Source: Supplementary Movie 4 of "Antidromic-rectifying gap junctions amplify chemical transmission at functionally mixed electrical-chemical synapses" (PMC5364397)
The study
The authors examine the Caenorhabditis elegans escape circuit, in which AVA premotor interneurons contact A-type cholinergic motor neurons through both chemical synapses and gap junctions. They combine electrophysiology, genetics and behaviour to ask how the two kinds of synapse work and whether they interact.

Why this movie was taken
It is one of a set showing the response to nose touch in different strains (wild type, mutants, cell-specific knockdowns, rescues). This one shows a worm with the deletion allele lgc-46(ok2949); lgc-46 belongs to the Cys-loop family of ligand-gated ion channels. In the assay, L4-stage worms are touched on the head with a platinum wire and tail swings during backward movement are counted. Single greyscale view of one dark worm on a light background, with no fluorescent marker, clock or scale bar. Frame rate, real duration and scale are not stated; the video has 421 frames, about 66 of them distinct.

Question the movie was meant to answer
How does an lgc-46 mutant worm move before and after a touch to the head?

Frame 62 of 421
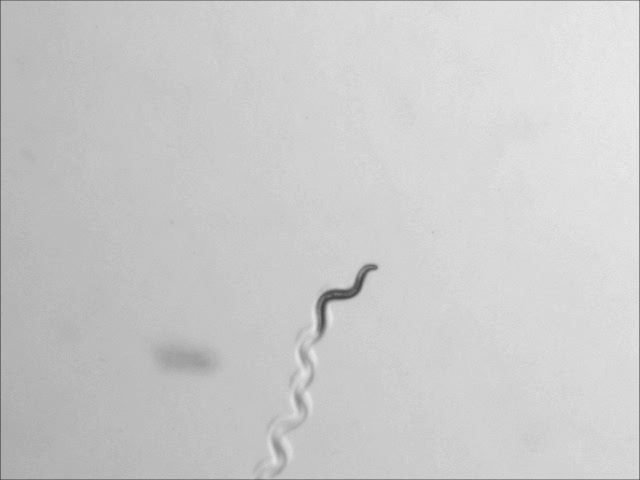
This lgc-46(ok2949) worm is, most likely, crawling forward undisturbed, before any touch. Its body holds an S-shaped wave, and the sinuous groove pressed into the agar leads up to one end, which should be the tail, putting the thinner, gently hooked head at the far end on unmarked surface. The regular groove suggests the mutant can still produce and propagate a rhythmic body wave; a single frame cannot prove direction.

In C. elegans, cholinergic motor neurons contract body-wall muscle on one side while GABAergic neurons relax the other. B-type motor neurons, coupled to AVB interneurons, drive head-to-tail waves for forward crawling. Head touch excites sensory neurons such as ASH and FLP, which recruit AVA; AVA then drives A-type motor neurons through acetylcholine release and gap junctions, reversing the wave so the worm backs away.

The experiment asks how well that escape runs without normal LGC-46. In other work, LGC-46 is an acetylcholine-gated anion channel at cholinergic motor neuron terminals that restrains release, so its loss could alter motor output. The number of tail swings during reversal will indicate how long the backward drive lasts, but behaviour alone cannot locate the affected synapse.

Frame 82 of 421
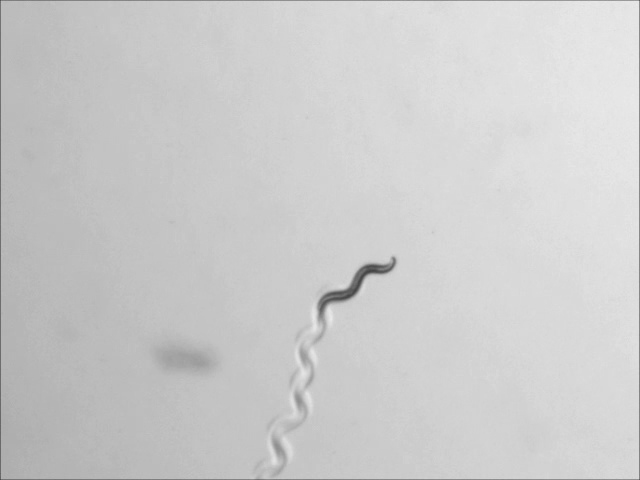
The lgc-46 mutant is crawling forward, which settles the direction left open earlier: its thin, hooked end advances onto unmarked agar by roughly a fifth of a body length, while the tail withdraws and exposes more groove. The body bends stay almost fixed on the agar as the worm slides through them, so each bend passes backward along the body about as fast as the worm advances, with little slip.

The head starts each new bend. Its tip first extends along one curve, then hooks sharply to the opposite side by the end of the interval, probably through alternating dorsal and ventral contraction driven by head motor neurons. In other work, B-type motor neurons sense the bend of the segment ahead and bend their own segment to match, which would carry this curve tailward.

No wire is visible and the worm does not reverse, so this is baseline forward movement, and the mutant's wave generation and propagation look grossly intact.

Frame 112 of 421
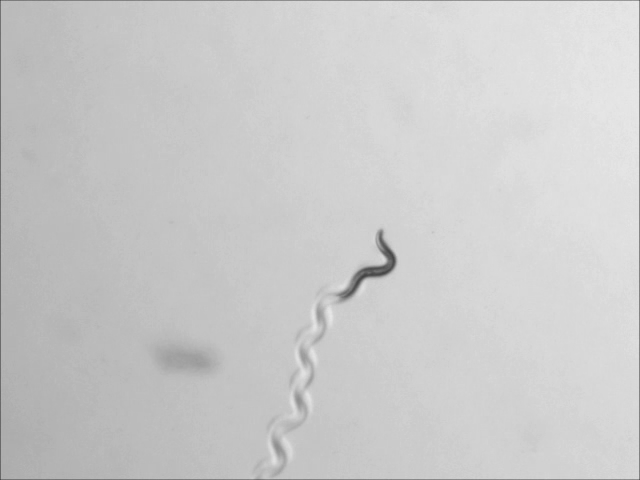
The lgc-46 mutant is still crawling forward, and it now changes course by making one unusually deep head bend. The small hook at the tip grows into a turn sharper than the bends behind it, carrying the nose back over toward the opposite side. By the end of the interval the tip has begun to curl the other way, so the head has started the next half-cycle.

The deep bend stays nearly fixed on the agar while the worm slides through it, moving from the nose to roughly the anterior third of the body. The tail meanwhile leaves another stretch of groove, so forward propulsion continues throughout the turn.

Stronger or longer contraction on one side of the head and neck probably causes this steering. In other work, SMD and SMB head motor neurons shape such bends. No wire is visible and the worm does not back up, so the turn looks spontaneous and says nothing yet about AVA-driven escape.

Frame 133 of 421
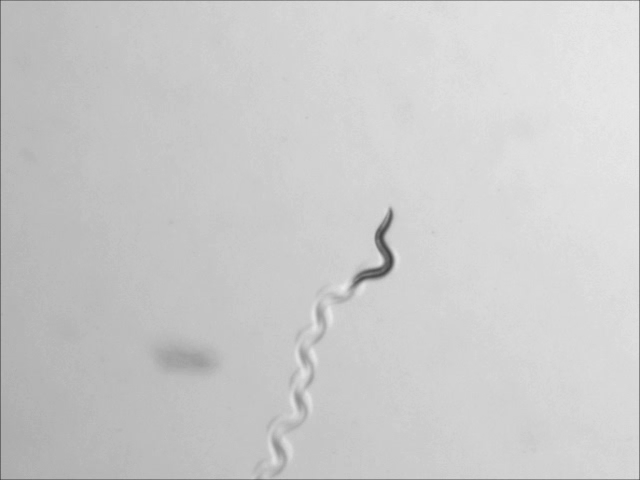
The lgc-46 mutant follows its steering bend with a counter-bend and keeps crawling forward. The slight curl at the tip becomes a clear bend to the opposite side, now just behind the head, and is shallower than the steering bend. By the end the nose is straightening out of it, perhaps starting the next reversal of curvature. The sharp turn was therefore one exaggerated half-cycle within a continuing rhythm.

The deep bend stays nearly fixed on the agar while the worm advances roughly a fifth of its length, so that bend now lies just behind midbody. Successive ventral cord motor neurons and muscles have probably taken it over in turn, beyond the head circuit that formed it. In other work, D-type GABAergic neurons relax the muscle opposite each contracting side.

Mutant propagation thus appears grossly intact, though subtle changes in transmitter release would not show here. With no wire or backing, AVA-driven escape remains untested.

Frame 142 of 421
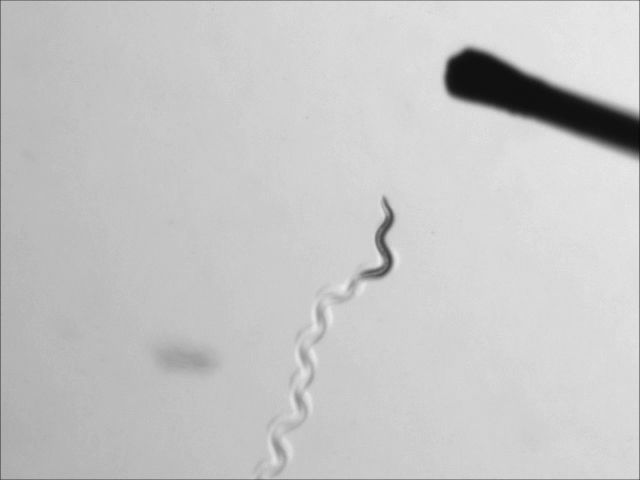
The lgc-46 mutant is still crawling forward as the platinum wire enters the field, and it has not been touched. The wire tip remains about a body length or more from the nose, and the worm neither pauses nor backs up. It advances by roughly a seventh of its length, with the tail leaving more groove. This is expected, since ASH and FLP respond to mechanical force at the nose; without contact they probably give AVA no touch-evoked drive, leaving the AVB and B-type motor neuron forward program dominant.

The nose, which was straightening, has swung to the opposite side and formed a new bend just behind it, confirming that the head had begun its next half-cycle. The deep steering bend, still fixed on the agar, now lies in the posterior third, so the wave has travelled most of the body without obvious loss. That makes this a sound pre-touch baseline for judging a reversal.

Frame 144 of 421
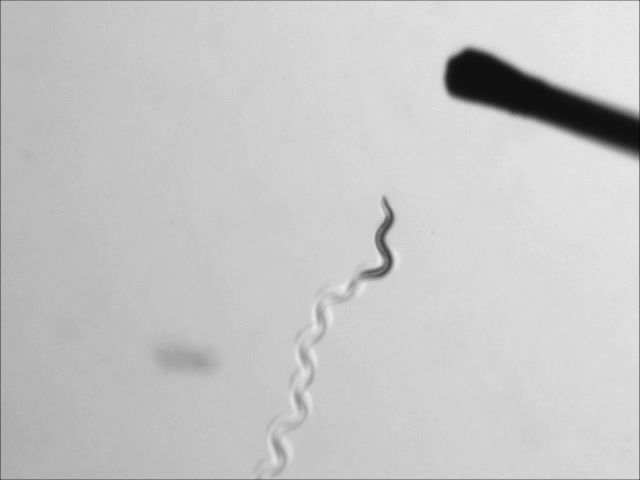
The lgc-46 mutant does not visibly change over this interval: its nose, each body bend and its tail stay in the same places, and the wire is equally still and has not touched the head. Because worm and wire are frozen together, and the video contains many repeated images, this is most likely one moment shown again. It should not be read as the worm pausing, or as AVB and B-type motor neuron drive being suppressed when the wire appears.

The stillness therefore says nothing about how the mutant senses touch or switches to AVA-driven backing. The forward-crawling posture described before still stands as the pre-touch baseline.

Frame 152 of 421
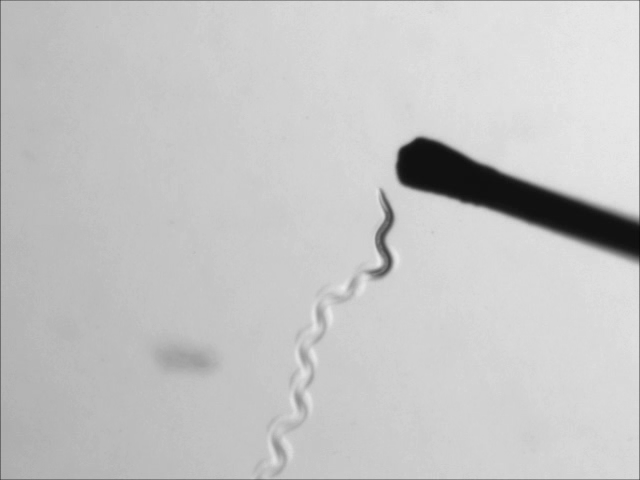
The lgc-46 mutant keeps crawling forward as the wire closes in, so its forward program still dominates just before the touch. The nose and tail each advance by less than a tenth of a body length, while the bends between them stay in place on the agar. The tail is now sliding around the deep steering bend, which has almost completed its passage along the body. Continued movement also supports reading the previous stillness as a repeated image rather than a pause.

The wire tip stops short of the nose by roughly a fifth of a body length, and no reversal starts. A nearby object alone has therefore not visibly triggered backing, as expected if ASH and FLP still lack the mechanical input needed to recruit AVA. The nose leans slightly farther from the wire, but this extends the head bend already under way, so it is probably ordinary head swinging rather than avoidance.

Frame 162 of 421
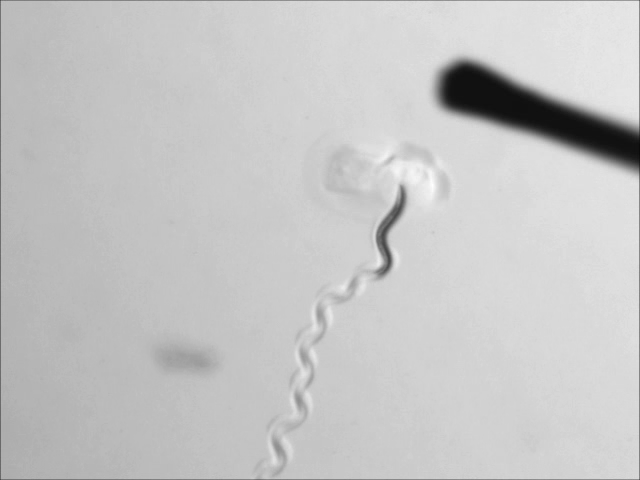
The lgc-46 mutant has now almost certainly received its head touch, but it shows no clear backing yet. The contact itself is not seen; fresh dents in the agar surround the nose and span where it lay before, and the wire has already lifted away. Pressing there would probably have activated ASH and FLP, giving AVA its first touch-evoked input.

The head and neck break the earlier pattern of bends staying fixed on the agar: the anterior bend is gone, and the nose lies to the opposite side without moving ahead. The wire may have pushed the head across, or neck muscles may have swung it, and the two cannot be separated here. The rear bends hold their places while the tail sits slightly farther forward, so B-type drive probably carried on until contact. Tail movement back into the groove would be the first firm sign of A-type-driven reversal; its absence so close to contact does not indicate a defect.

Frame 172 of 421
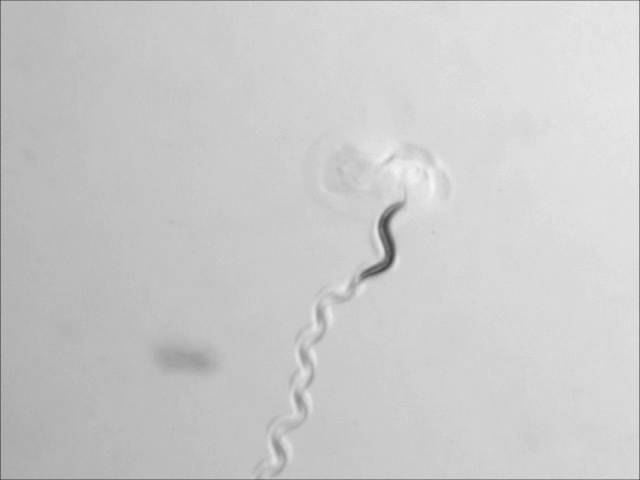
The lgc-46 mutant is now backing away, so loss of normal LGC-46 has not prevented this worm from starting an escape reversal. The tail re-enters its groove by roughly a sixth of a body length, while the nose withdraws a similar distance from the dented agar; movement at both ends rules out a simple head flinch. The wire is no longer in view, so the worm is not being pushed.

The body bends stay nearly fixed on the agar as the worm slides backward through them, so the rear bend has shifted from near the tail toward midbody. Touch input has probably let AVA and A-type motor neurons override AVB/B-type forward drive. In other work, A-type neurons can generate backward rhythm themselves, with AVA setting its strength.

The tail lies along the old groove, which may help guide it. No full tail swing is visible yet, so how long the backward drive lasts remains unknown.

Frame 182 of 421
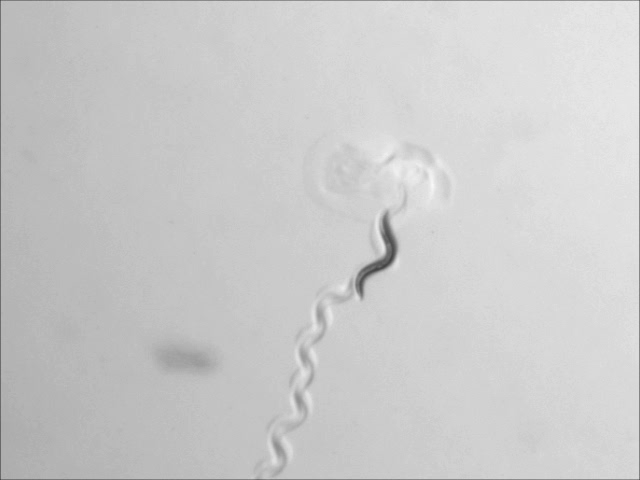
The lgc-46 mutant is still backing and now makes a new bend at its tail, so the backward wave starts at the rear. The tail tip leaves the old groove and curls away onto unmarked agar, while the worm slides back by roughly another sixth of a body length. This weakens my suggestion that the groove guides the tail: the new curve is probably set by the worm's own motor output.

The bend near midbody is the deep steering bend made during the approach. It holds its place on the agar as the worm slides back, and the bend ahead of it has almost run off the head. Curvature is thus passing from tail to head, the reverse of forward crawling. The most posterior A-type neurons, such as DA9 and VA12, probably drive contraction on one side of the tail while AVA input persists; in other work, DA9 was the most active A-type oscillator (PMC5780044).

This is the first visible tail swing, or at least its first half. A swing to the opposite side would show that the backward rhythm continues.

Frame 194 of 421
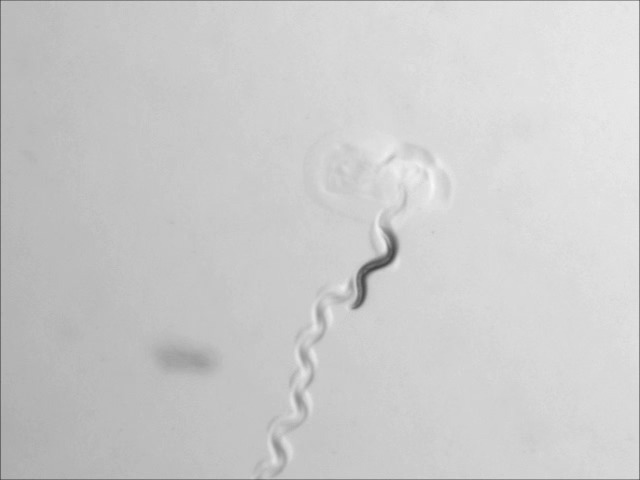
The lgc-46 mutant is still backing, and its tail now swings to the opposite side, so the posterior motor circuit has begun a second half-cycle. The tail tip reverses its earlier curl into a small hook, while the nose withdraws by roughly another sixth of a body length. This is the opposite swing the last note was waiting for, and it shows that the backward drive outlasts the touch.

The first tail-made bend stays nearly fixed on the agar as the worm slides through it, so it now lies about a third of the way forward from the tail. The older midbody bend has moved into the front part of the body. A-type neurons on the dorsal (DA) and ventral (VA) sides are probably taking turns at the tail, with AVA input keeping them active and D-type neurons relaxing the opposite muscle.

Normal LGC-46 is therefore not essential for this alternation, though its effect on reversal length remains open.

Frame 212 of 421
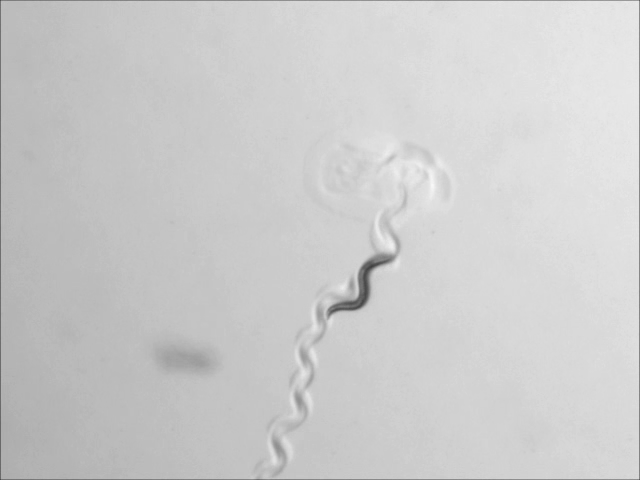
The lgc-46 mutant sustains its backward rhythm into a third half-cycle. The small tail hook deepens into a full bend, completing the second swing, and the tail tip then starts curving the opposite way, toward the same side as the first swing. Meanwhile both nose and tail travel backward by roughly a quarter of a body length.

The two tail-made bends hold their places on the agar as the worm slides through them. The first now lies in the front half and the second about a third of the way forward from the tail, while the older bend ahead has run off at the nose. The posture is thus now mostly one made during the reversal, probably by A-type neurons under continuing AVA drive.

The new tail curve begins as the tip meets the old groove, so the groove may help shape it. The preceding alternation favours motor rhythm as the main cause. The reversal has not ended, and its length cannot be judged as abnormal without wild-type worms.

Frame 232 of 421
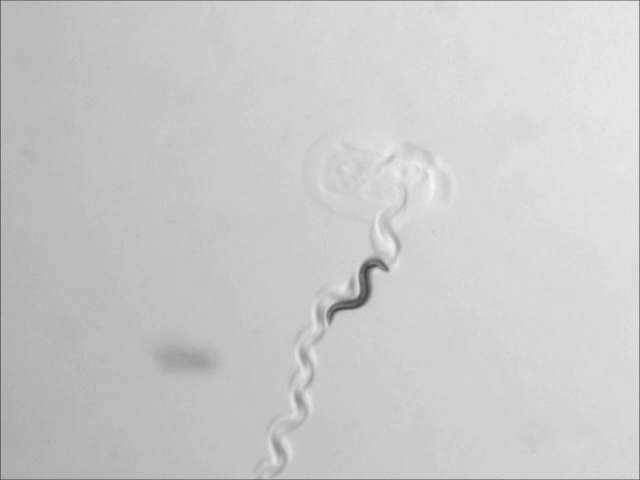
The lgc-46 mutant's reversal appears to be running down. It slides backward by only about a tenth of a body length, much less than over the previous interval, and then tail and midbody stay in place while the head alone moves. The slide deepens the third tail curve into a clear hook, but no opposite swing follows. Waning AVA and A-type drive is the likely reason, although a brief pause before more backing would look the same.

The nose, which had been trailing passively along the track, now hooks sharply toward the side where the neck was already curving. The wire is absent, so head and neck muscles are probably contracting more strongly there. In other work, reversals often end in a deep head bend, with motor neurons such as SMD and RIV involved, before forward crawling resumes. This could be that transition, but the nose has not yet advanced, so B-type drive cannot be said to have taken over.

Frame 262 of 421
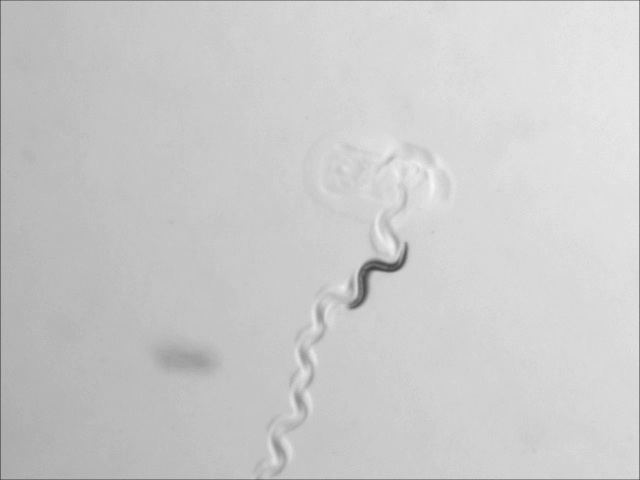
The lgc-46 mutant has ended its reversal and resumed forward crawling, so the previous slowdown was the switch between programs, not a pause before more backing. The nose and tail both advance by roughly a quarter to a third of a body length. The third tail curve unwinds as the tail slides through it, with no opposite swing, so this escape had two clear tail swings and a partial third.

The bends hold their places on the agar while the worm advances through them. The terminal head hook becomes a bend nearing midbody, and the nose swings to the opposite side, starting a new half-cycle. Head-to-tail propagation has therefore returned, probably because AVA/A-type drive fell and AVB/B-type drive recovered.

The worm leaves its old track at the hook, but the nose then curves back alongside it, so no deep omega turn accompanied the switch. The mutant can therefore end backward drive, but one trial cannot show whether its reversal length is normal.

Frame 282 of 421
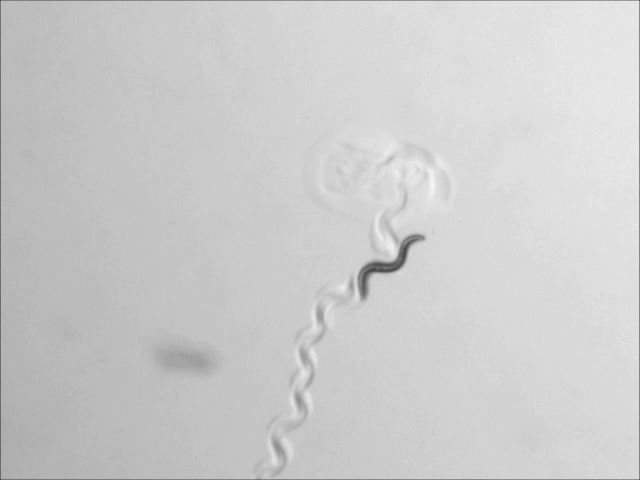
The lgc-46 mutant keeps crawling forward, confirming that the forward program has taken over again. The nose and tail each advance by roughly a sixth of a body length while the bends between them hold their places on the agar. This is only a little less than the fifth covered over the same number of frames before touch, so AVB/B-type drive has probably recovered well.

The head completes another alternation: its tip swings away from the old track and forms a new bend on unmarked agar. The terminal head hook, meanwhile, has passed midbody and lies about a third of the way forward from the tail, and the tail has slid out of the second curve made during backing. The posture is thus being replaced from the head backward.

The worm is also heading past the touched patch rather than back into it. That modest change of course probably comes from the terminal head bend, though whether this crawl continues in that direction is not yet clear.

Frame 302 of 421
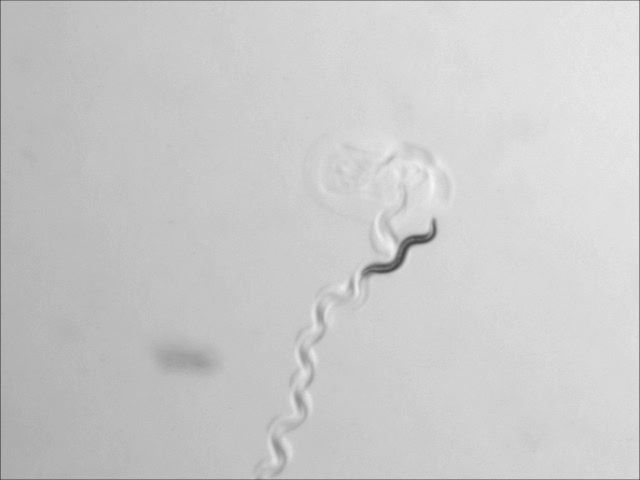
The lgc-46 mutant keeps crawling forward and adds another half-cycle of head bending, so the recovered AVB/B-type program is now sustained. The nose and tail each move forward by roughly a quarter of a body length, more than over the previous interval and as fast as before touch. The bends stay nearly fixed on the agar, and the terminal head hook has reached the tail. Nearly all of the body has thus taken up curvature made since the switch, probably passed from segment to segment by B-type neurons.

The nose straightens out of its previous bend, then curls sharply to the opposite side, toward the edge of the touched patch. My earlier reading that the worm was heading past the patch may therefore have been premature, although a single head swing need not set its course. No wire is present and no new reversal starts, so the escape drive shows no sign of rekindling.

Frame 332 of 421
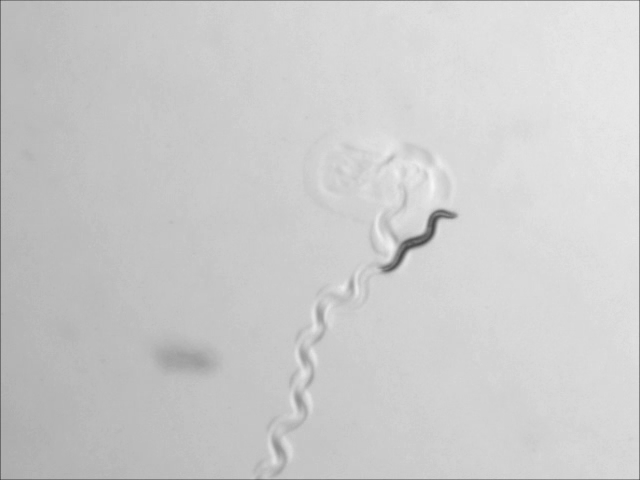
The lgc-46 mutant keeps crawling forward, and its head completes another alternation, so the recovered AVB/B-type program persists without a renewed reversal. The nose first extends along the existing curve to the rim of the touched patch, then bends sharply away from it and ends on unmarked agar. As the nose tip turns at the rim, the worm's advance falls briefly to roughly half its recent pace or less, then picks up again. Mechanical sensing of the dented rim could have caused this slowing and the turn, but the turn may be no more than the next half-cycle, since the preceding bends alternated in the same way. Meeting the rim did not visibly trigger AVA-driven backing.

The body bends remain nearly fixed on the agar while the tail advances by roughly a fifth of a body length. The terminal head hook has run off the tail and is left behind as groove, so the whole body now carries curvature made since forward crawling resumed.

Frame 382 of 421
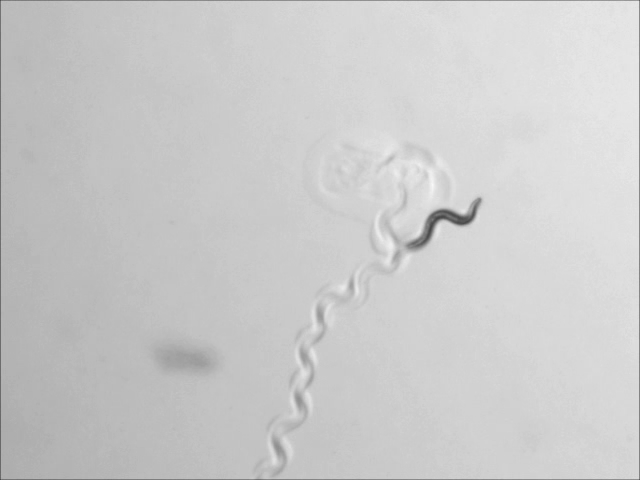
The lgc-46 mutant keeps crawling forward and continues to replace its posture from the head backward. The tail advances by a little more than a third of a body length and slides out of the first bends made after the switch, which are left behind as groove. The bend that formed beside the touched patch stays nearly fixed on the agar and now lies just behind midbody.

The head first extends and dips away from the patch, then curls sharply to the opposite side and straightens into that new direction, adding another half-cycle. Since the body follows past the rim onto unmarked agar, the worm is indeed leaving the patch, and the earlier swing toward it was probably ordinary head alternation.

No second reversal appears, so AVA/A-type drive probably stays low. Propagation looks intact, but the worm covers only about 7% of its length in every ten frames, against about 10% before touch and just after the reversal. Forward drive may be easing, though one trial cannot tie that to the mutation.

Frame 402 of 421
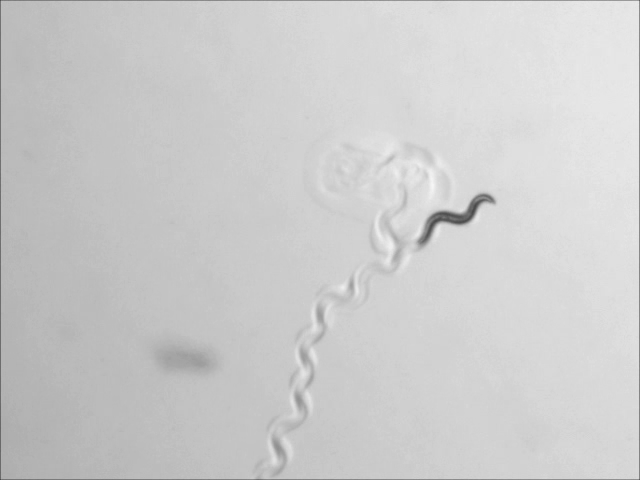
The lgc-46 mutant adds another forward half-cycle, with the new bend again starting at the head. The nose, which had straightened after its last swing, arcs over and ends as a hook toward the opposite side, probably because head motor neurons have shifted contraction from one side of the neck to the other.

The bends behind it stay almost fixed on the agar while the nose and tail advance by roughly a seventh of a body length. The bend formed beside the touched patch therefore now lies about a quarter of the way forward from the tail, as expected if B-type neurons keep handing curvature tailward. Advance over the same number of frames was nearer a fifth before touch, so the slower pace of the last interval continues. The body wave itself keeps its shape, so this is probably a lower wave frequency rather than slipping.

The worm keeps heading away from the patch, with no pause or renewed backing, so nothing suggests that AVA/A-type drive is returning.

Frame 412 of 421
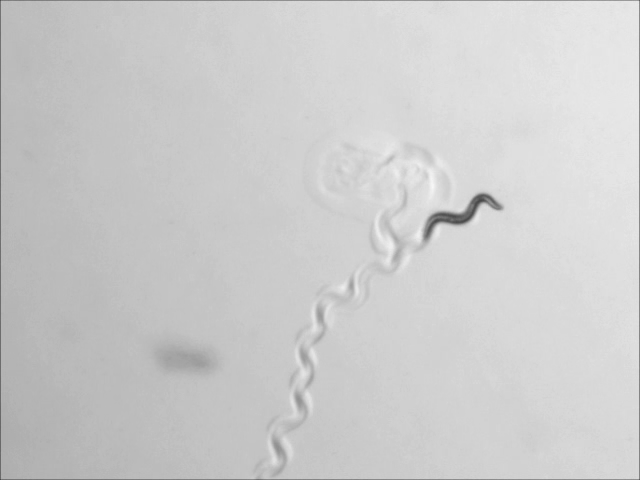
The lgc-46 mutant is still crawling forward, and its head is now passing out of the latest half-cycle. The hook at the nose opens as the head extends onto fresh agar, and the very tip flattens, perhaps starting the opposite bend. Muscle on the contracted side of the head is probably relaxing as head motor neurons shift drive across, though no full counter-bend has formed yet.

The nose and tail each advance by a little under a tenth of a body length while the bends between them hold their places. The hook's curve is thus passing from the nose into the neck, as expected if it will be handed to B-type neurons farther back. The pace matches the previous interval, so the worm neither recovers its pre-touch rate nor slows further.

The worm keeps leaving the touched patch without pausing or backing, so AVB/B-type drive most likely still dominates.

